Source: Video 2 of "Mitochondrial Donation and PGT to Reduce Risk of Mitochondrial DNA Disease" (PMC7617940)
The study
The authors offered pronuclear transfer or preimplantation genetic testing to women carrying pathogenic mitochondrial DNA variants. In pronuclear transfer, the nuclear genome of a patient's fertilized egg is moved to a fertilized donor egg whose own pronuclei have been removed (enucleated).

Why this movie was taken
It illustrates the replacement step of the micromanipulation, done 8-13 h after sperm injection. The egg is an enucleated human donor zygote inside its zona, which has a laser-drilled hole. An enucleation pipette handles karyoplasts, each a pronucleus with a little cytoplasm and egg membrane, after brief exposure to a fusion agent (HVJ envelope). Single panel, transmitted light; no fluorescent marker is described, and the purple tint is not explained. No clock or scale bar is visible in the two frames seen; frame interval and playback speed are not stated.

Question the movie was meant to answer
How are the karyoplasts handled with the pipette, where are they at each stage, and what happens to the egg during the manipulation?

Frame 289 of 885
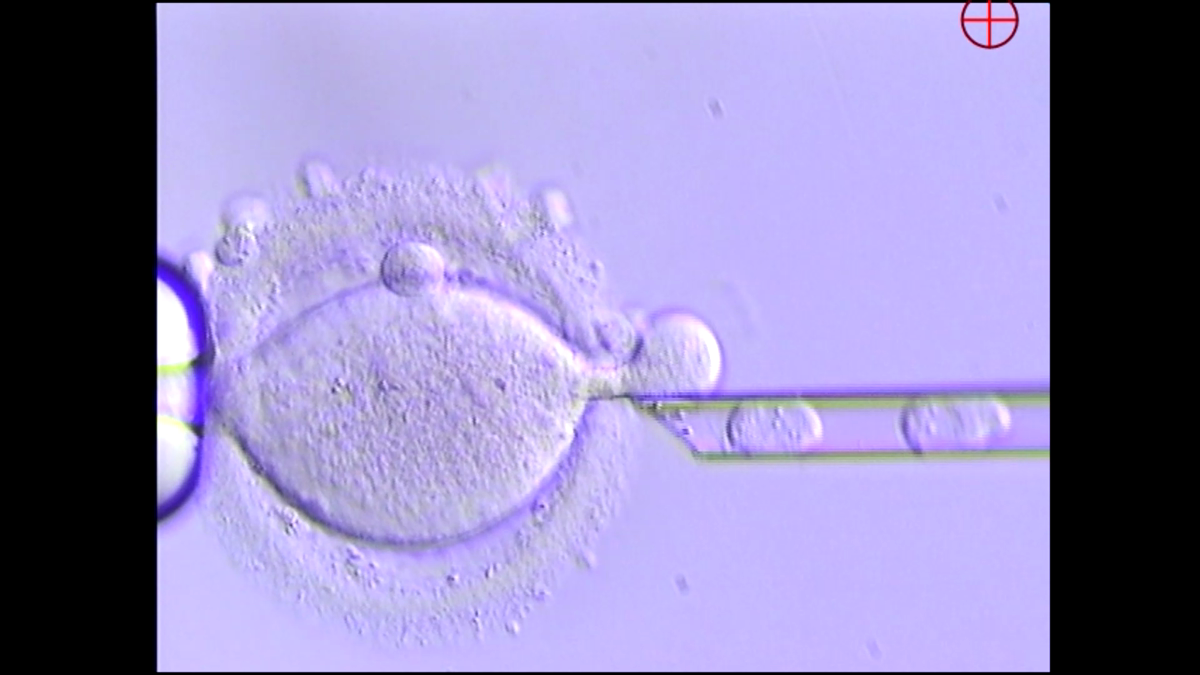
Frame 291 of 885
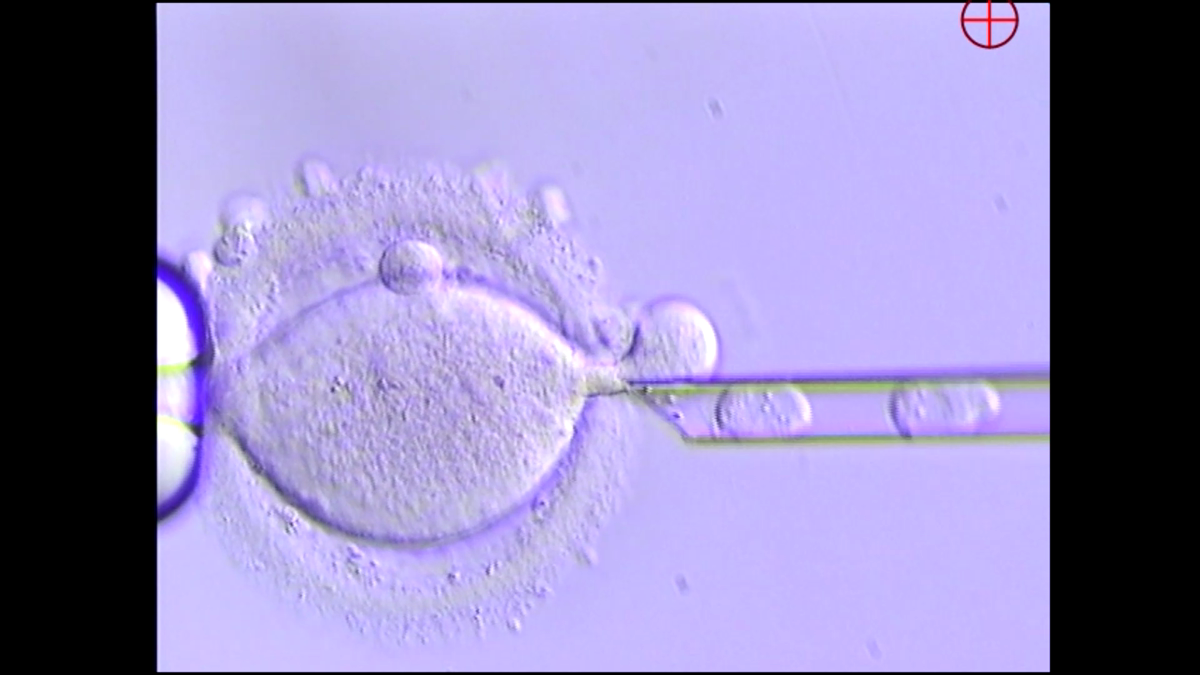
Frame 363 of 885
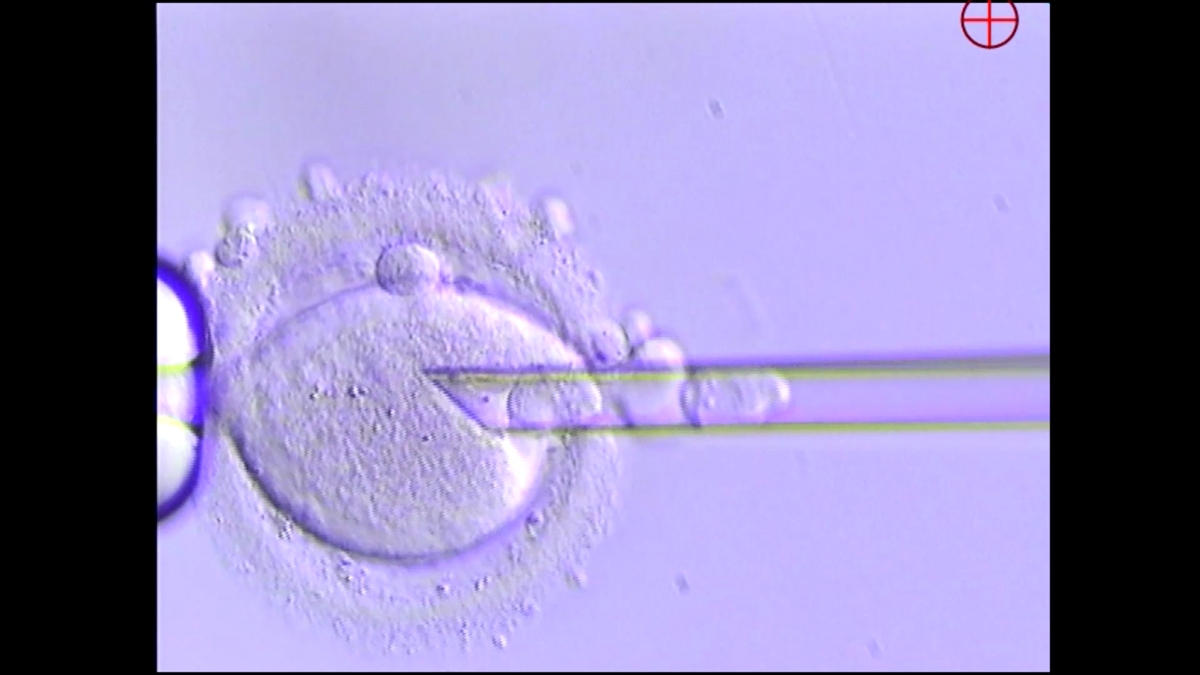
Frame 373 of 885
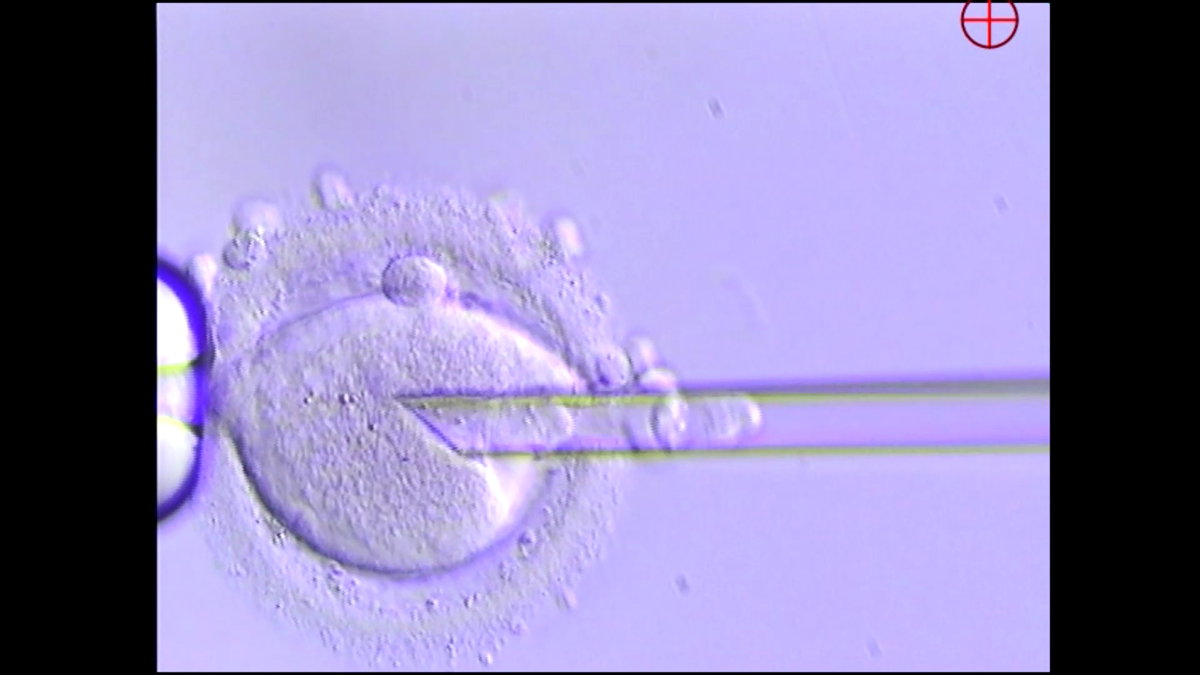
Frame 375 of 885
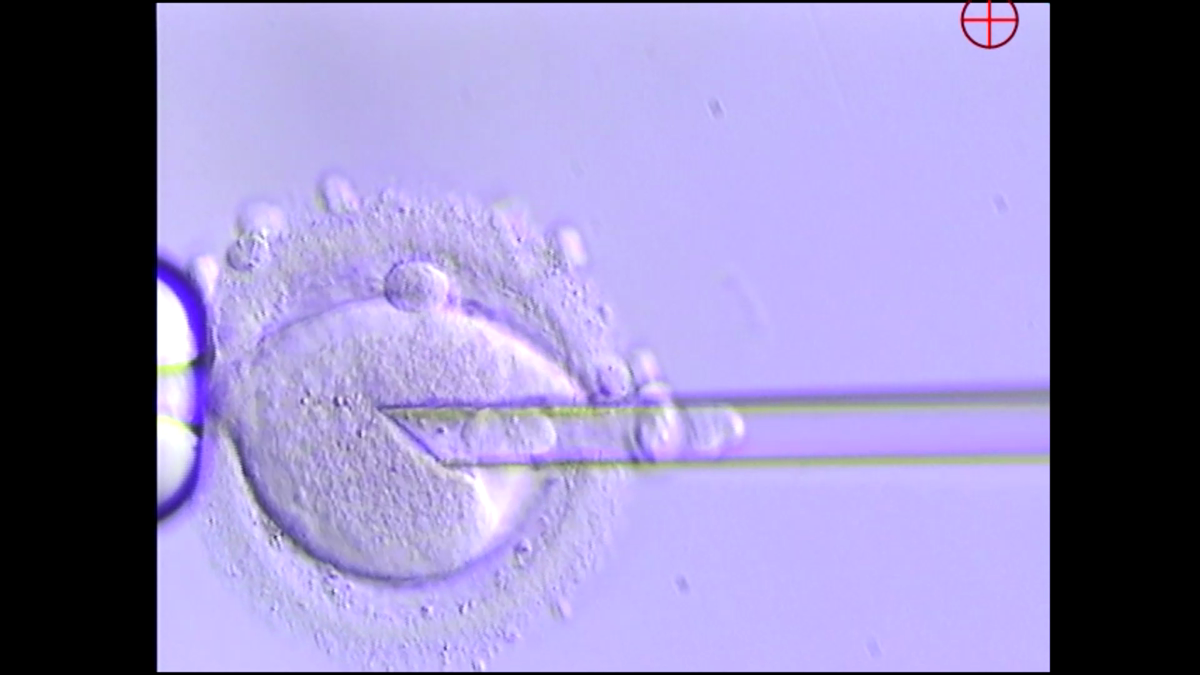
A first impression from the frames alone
The bulb shrinks while the egg is being indented, when raised internal pressure might have inflated it. Seen: the bulb is full-sized at 291-303. By about 353-363 its outline is much narrower but still nearly as tall, and it is clearly small once unobstructed at 857-883. Known: pushing a tool into a cell displaces cytoplasm and raises surface tension, and membrane under tension can be drawn from a connected reservoir. Inference: the infolding around the bevel may have pulled membrane, with cytoplasm following, out of the bulb through its neck. The bulb would then be the slack that lets the egg take a deep, wide pipette without rupture. Shaft compression, fragment loss and overlap are rivals; overlap cannot explain the final size.

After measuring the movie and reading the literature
Leaked egg bulb shrinks as pipette pushes in
In one filmed human donor egg, a bulb of egg cytoplasm hanging outside the shell shrinks as the transfer pipette is pushed in and stays small after it leaves, so most of its contents probably went back into the egg.

The decisive tests of mechanism, membrane labelling and volume imaging in several eggs, cannot be run on this material. What follows concerns one bulb in one egg.

The enucleated donor egg carries a round bulb of cytoplasm outside its zona, joined to the egg by a neck through the laser hole. The first reader saw it shrink as the pipette indented the egg, and that is confirmed. For 261 frames without contact it does not change. When the shaft first presses it from below, it rides upward and its outer edge moves only 1 px. As the pipette then moves inward, the outer edge retreats by about 38 px between frames 303 and 353, while the other border stays against the same zona debris. It holds still during the long deposition of karyoplasts. After withdrawal its radius is about 0.5-0.6 of the start by two matched measures, a volume loss of roughly 80%, with no clear refilling.

Caveats: around 343-395 the shaft overlaps the bulb, and fits there fail a control. At 363 the bulb is narrow but still tall, so part of the loss could be later. From 353 to 363 narrowing stops although the tip goes deeper.

Narrowing follows axial advance step by step (rho 0.49, p=0.003, 30 steps), but only moderately, and creeps on during pauses. Upward shaft movement, the squeezing rival, does not predict it once advance is held constant (0.11, p=0.28), and narrowing continues in 14 steps when the shaft does not rise; retreat is nevertheless somewhat faster on rising steps. Squeezing is therefore unlikely to be the sole cause, but may contribute.

The best reading is that the bulb drains back through its neck as the pipette enters by the same route. The small bulb's higher Laplace pressure favours this, so there is no paradox. Latrunculin A and nocodazole in the medium may help (inference). Tension-driven membrane draw cannot be told from simple dragging of the neck. Unseen leakage out of focus is possible. Protection from rupture is untested.

Movie 1 gives a cruder look-alike, a nub pushed straight in by the tip.

The paper scores leaked cytoplasm as a static volume (Fig. S5) and reports lysis without splitting by leakage (Fig. S6); its video legends do not mention the bulb. Bleb retraction (PMC4632591) and membrane reservoirs (PMC8564416) are known; no oocyte report was found in ten searches. The practical point is modest: when leakage is scored may matter.

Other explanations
(1) Shaft squeezing cytoplasm back through the neck. As sole cause about 15%: pressing the bulb up about 19 px at 273-289 moved the edge only 1 px, and shaft rise does not predict narrowing once axial advance is held constant (0.11, p=0.28). As a contributor about 45%: the shaft touches or overlies the bulb throughout, retreat is somewhat faster on rising steps, and the bulb is flattened at 357-363. Pressure along the optical axis cannot be measured. (2) Neck and bulb membrane dragged in by the tip, rather than drawn by tension: a variant of the main reading; about even odds, not separable; Movie 1 is of this kind. (3) Leakage or fragment loss out of focus: 10-15%; no fragment seen, but one focal plane. (4) Overlap or defocus only: <5%; real at 343-395 but cannot halve the unobstructed final size. (5) Spontaneous retraction: <5%; bulb unchanged for 261 frames before contact.

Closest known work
Nearest opened: PMC4632591 (passages), a model of bleb retraction at constant cell volume by membrane shrinkage and cortex retraction. Same: a connected protrusion returns to the body. Differs: an intrinsic, cortex-driven process, no tool, no oocyte. PMC8564416 (passages): aspirated plasma-membrane vesicles recruit area from connected nanotubes under tension. Same: reservoir principle. Differs: nanotubes, isolated vesicles. PMC7617940 (source, opened): leakage score only. Abstracts only: PMC5532237, PMC5709380, PMC6056535. Hyslop 2016, the parent technique paper, was not retrieved and not read. What is left as new: one filmed example of a leaked, still-connected bulb of a human cytoplast shrinking with pipette advance. Embryologists probably see this routinely (inference).

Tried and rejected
Circle fits to the visible cap: dropped after about 339 because the masked control was biased. The first fitting run stopped printing at frame 367. Tip tracking by upper-edge colour failed over egg texture; replaced by the lower bevel corner. Apex height is confounded by the shaft lifting the bulb and by egg motion. The 0.96 overall correlation is not used as proof. The 77% volume loss mixed two edge definitions; replaced by matched measures. Egg-volume gain not attempted (about 1%).

